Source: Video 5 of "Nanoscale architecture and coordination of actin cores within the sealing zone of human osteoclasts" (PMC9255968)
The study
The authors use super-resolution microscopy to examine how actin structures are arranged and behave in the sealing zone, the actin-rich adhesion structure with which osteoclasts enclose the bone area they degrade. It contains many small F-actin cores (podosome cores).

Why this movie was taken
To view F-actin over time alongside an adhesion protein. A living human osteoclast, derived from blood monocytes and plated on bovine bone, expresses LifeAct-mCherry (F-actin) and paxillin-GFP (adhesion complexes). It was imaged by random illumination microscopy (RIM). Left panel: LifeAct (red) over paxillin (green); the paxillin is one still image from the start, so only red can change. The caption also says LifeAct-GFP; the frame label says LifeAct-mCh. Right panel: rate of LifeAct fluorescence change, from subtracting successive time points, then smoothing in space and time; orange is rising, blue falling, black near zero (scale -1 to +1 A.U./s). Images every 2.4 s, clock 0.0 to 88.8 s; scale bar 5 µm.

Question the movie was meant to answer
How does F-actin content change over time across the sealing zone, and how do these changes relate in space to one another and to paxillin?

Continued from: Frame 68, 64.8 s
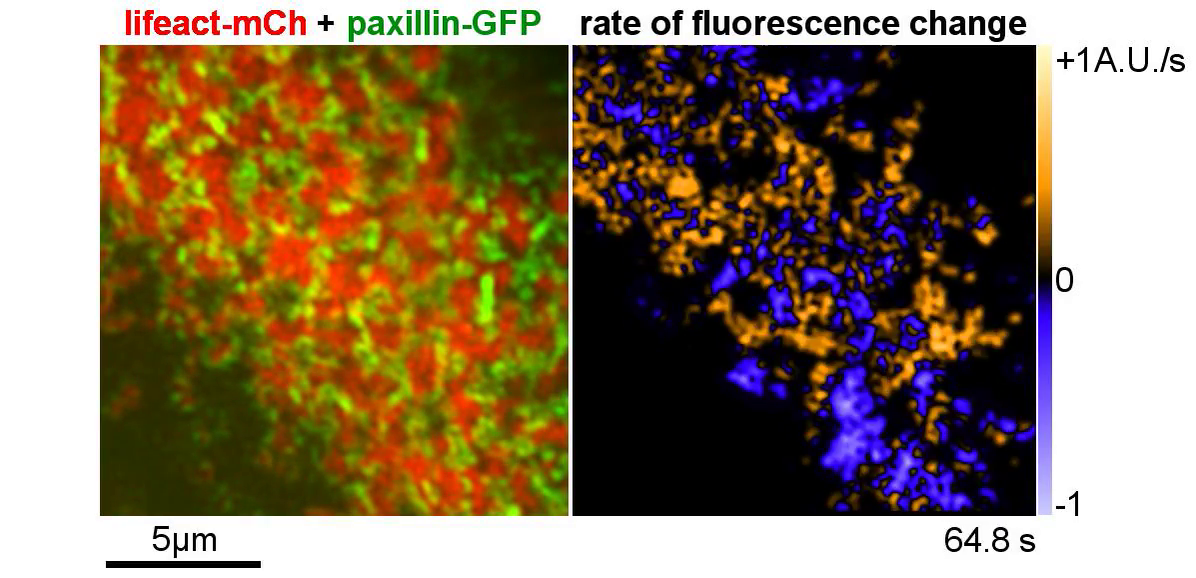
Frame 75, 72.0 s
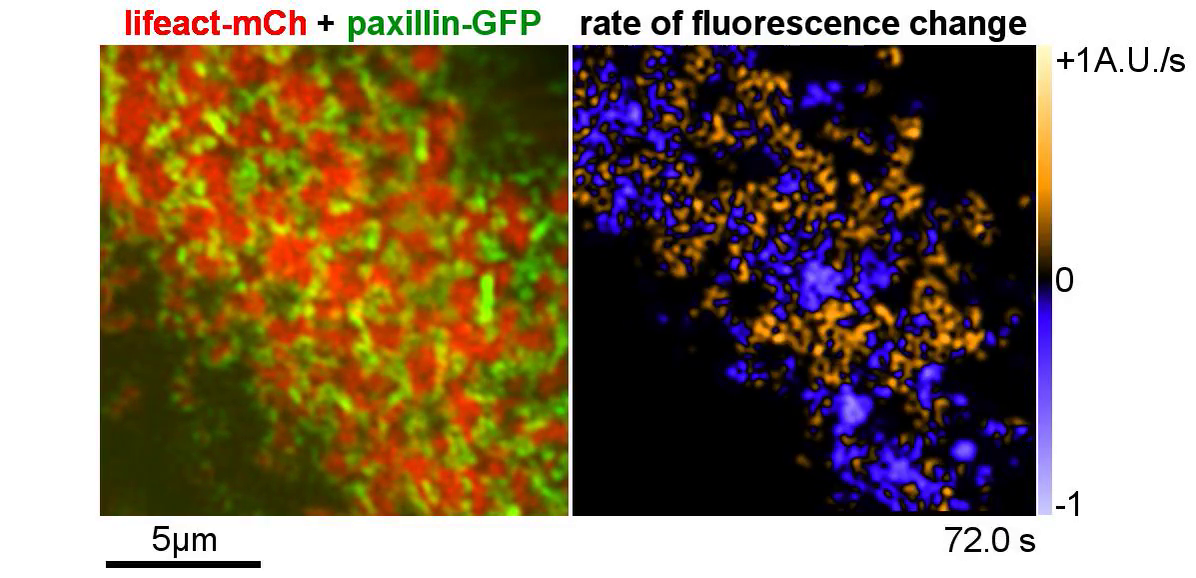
Cores in the middle of the belt have switched together into net F-actin loss. A small loss patch there strengthened from 67.2 s, and by 72.0 s it had become a domain about 3–4 µm wide with a strong focus just over 1 µm across. The losses I described as breaking up at 64.8 s were therefore only briefly dispersed.

Beside this domain, the two assembling groups lost their strong peaks while gains filled much of the gap between them. They now form a weaker, perforated band across the belt, so assembly is more widely shared but slower. Farther along, the long-lived loss domain has shrunk to a focus of about 1 µm, with losses persisting toward that end. At the opposite end, the compact gain focus dissolved and losses spread through its neighbourhood.

Gain and loss thus alternate along the belt over a few micrometres, with cores visibly in place. Local mechanical coupling or competition for actin could produce this, but the map cannot distinguish them.

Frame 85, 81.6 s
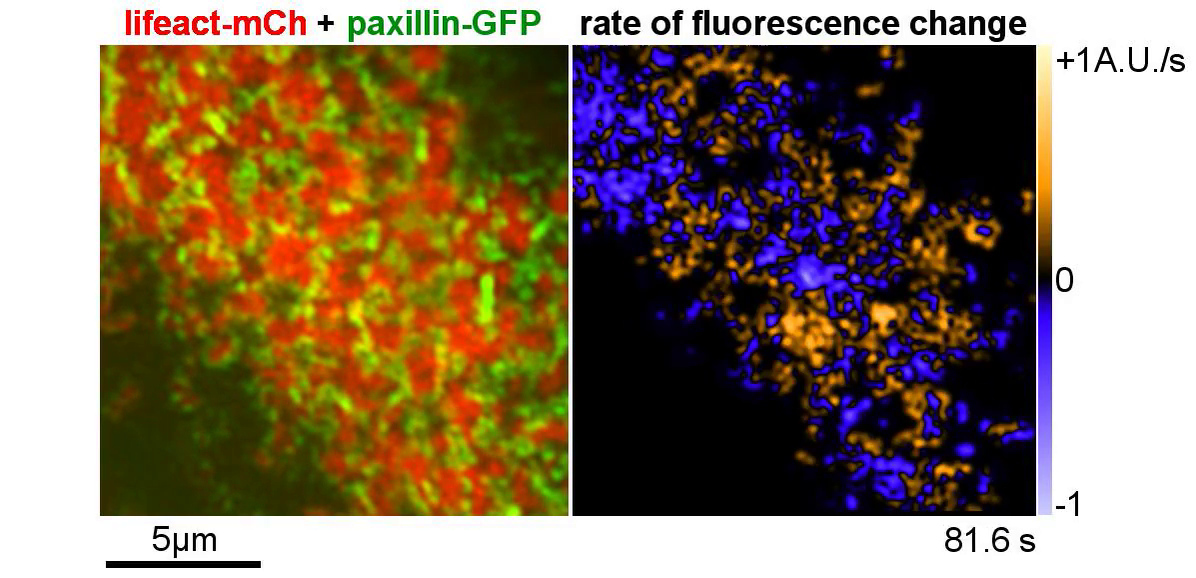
Cores next to the mid-belt loss domain have stepped up net F-actin assembly together, so the slower assembly I noted at 72.0 s was only a lull. Gains strengthened near the belt's edge by 74.4 s and filled a strip about 4 µm long by 76.8 s. The strip then resolved into a focus roughly 2 µm wide and a smaller one across the belt, with mixed cores between them. Both lie where cores lost F-actin strongly earlier in the movie, and their LifeAct is recovering toward its starting level, so assembly here continues to refill depleted neighbourhoods. The adjoining loss focus softened slightly but persisted for the whole interval, so these neighbours sustain opposite actin balances.

Toward the far end, net loss is slackening without ending: the 1 µm loss focus broke up and small gains appeared among the remaining losses. At the opposite end, scattered losses merged into a domain about 3 by 4 µm, strongest after 79.2 s. Bleaching cannot explain such opposite trends. With no visible core displacement over this interval, locally coupled turnover on separate schedules remains likely, though the map cannot identify what couples the cores.

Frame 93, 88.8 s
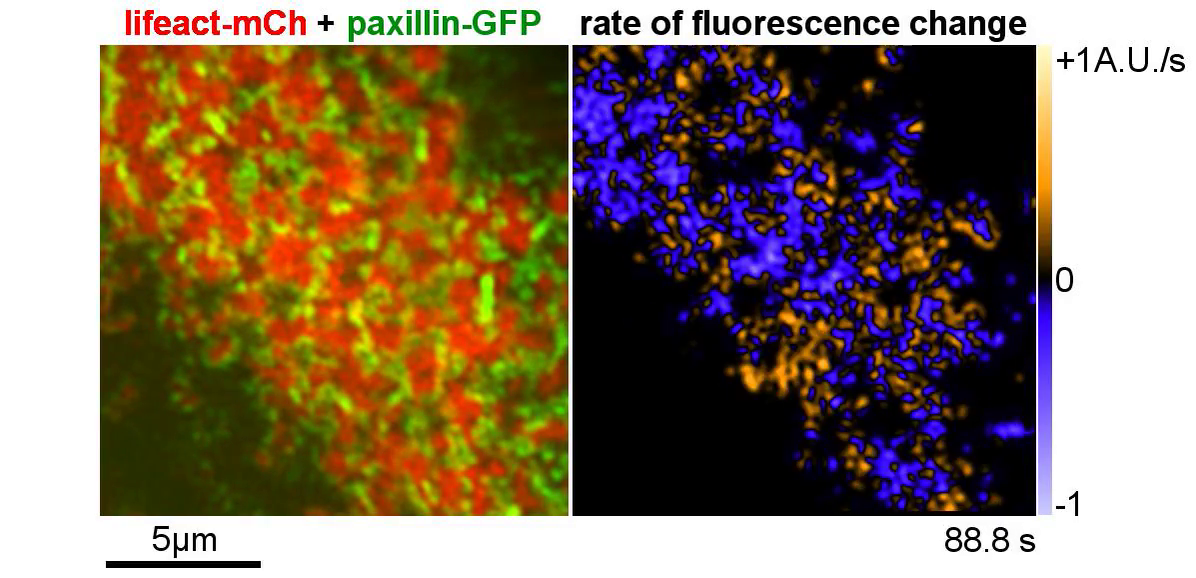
Net F-actin loss has spread to more cores in the mid-belt domain, and its centre has moved. A small neighbouring patch strengthened by 84.0 s, and by 88.8 s it was the strongest focus, about 2 µm from the original one, which had weakened. Loss now extends from there toward the end domain, which persists. In the adjoining gain group, assembly moved the other way, out to the belt's edge: the 2 µm focus thinned while edge cores rose to a new peak by 88.8 s. The smaller focus across the belt was fading. Such overlapping handovers fit coupling between neighbours, but staggered independent timing remains possible.

The far-end cores, whose losses had only slackened, regrouped into a loss domain about 2 µm wide. Over the whole movie, the belt holds its position while groups about 1 µm or more across rise and fall together, probably as a locally coupled network. The seal's actin is not static, however: the fine LifeAct pattern now only partly resembles the first frame, some central cores have emptied and largely refilled, and a notch in the opposite edge has lost over half its displayed signal without recovering. The static paxillin image cannot show whether adhesions follow these changes.

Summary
The osteoclast holds its sealing zone in position while continually remodelling the F-actin within it. In podosomes generally, Arp2/3-driven assembly and filament loss set each core's actin content, and in osteoclasts actin fibres interconnect neighbouring cores (PMC1779809). Here small groups of cores gain or lose LifeAct together. At 21.6 s a strong focus of gain lay beside an equally compact loss at the belt's edge, and by 26.4 s its neighbours had joined the gain. Losses dominated the belt most strongly around 36 s and still did at 43.2 s, while assembly moved inward from that edge. By 64.8 s gains covered about twice the area of losses, and by 88.8 s losses slightly exceeded gains again. These changes add up. The early focus kept its added LifeAct, a central neighbourhood dimmed by about two-fifths up to 50 s and then largely refilled, and part of the opposite edge lost over half its displayed signal. The belt's layout persists without net sliding, but its fine LifeAct pattern correlates only about 0.45 with the first frame by 88.8 s. Local coupling of turnover probably underlies the groups.

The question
The movie answers this partly. F-actin change is patchy and reversible, and gains and losses coexist in every frame. Synchrony is short-ranged: after removing belt-wide trends, the rate traces of cores about 0.5 µm apart correlate at roughly 0.3, falling to about 0.15 near 0.9 µm and almost nothing beyond 2 µm. LifeAct intensity itself gives a similar range, so map smoothing alone does not create it. The larger domains are therefore loose and changing collections of such groups. Neighbourhoods typically keep their direction for about 20 s, longer than the map's temporal smoothing. In dendritic cells, too, neighbouring but not distant podosomes fluctuate together (PMC5062568). The relation to paxillin is largely unanswered. Rates of change are smaller where initial paxillin is bright, as expected where LifeAct is sparser, but their sign does not follow paxillin. Core pairs were no less synchronous with a paxillin line between them, though few pairs could be compared. A still image cannot show whether adhesions change with actin.

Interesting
1. The belt's overall balance swings from mostly loss (about 36 s) to mostly gain (64.8 s), then back toward loss (88.8 s). A companion movie of another sealing zone swings similarly but more slowly. A cell-wide signal, such as Rho activity or calcium, could act over local coupling. Confidence is modest: the swing does not scale with local LifeAct brightness and the off-belt signal is nearly steady, but focus could contribute. A stable membrane marker and an activity sensor would test it.

2. One edge neighbourhood passes through a single slow cycle: gain until about 26 s, loss from about 29 s to the late seventies, and gain again by 86 s. The central neighbourhood does the opposite, losing until about 48 s and then gaining. Cores may fluctuate over several tens of seconds, but one cycle cannot establish a period. In a model of podosome clusters, diffusing actin monomers released by shrinking cores feed their neighbours (PMC10202956), which could give such opposed timing. Longer recordings, with and without myosin or Arp2/3 inhibition, could test it.

3. A small edge structure gains LifeAct as a ring around a quieter centre at 0.0 s, fills in by 9.6 s, and forms a wider, broken ring near 19 s as its LifeAct spot enlarges. This could be a core growing outward, or a rim turning over separately from its interior. Confidence is low, given one example and a processed map. Unsmoothed radial profiles, or photobleaching of labelled actin, could separate these.

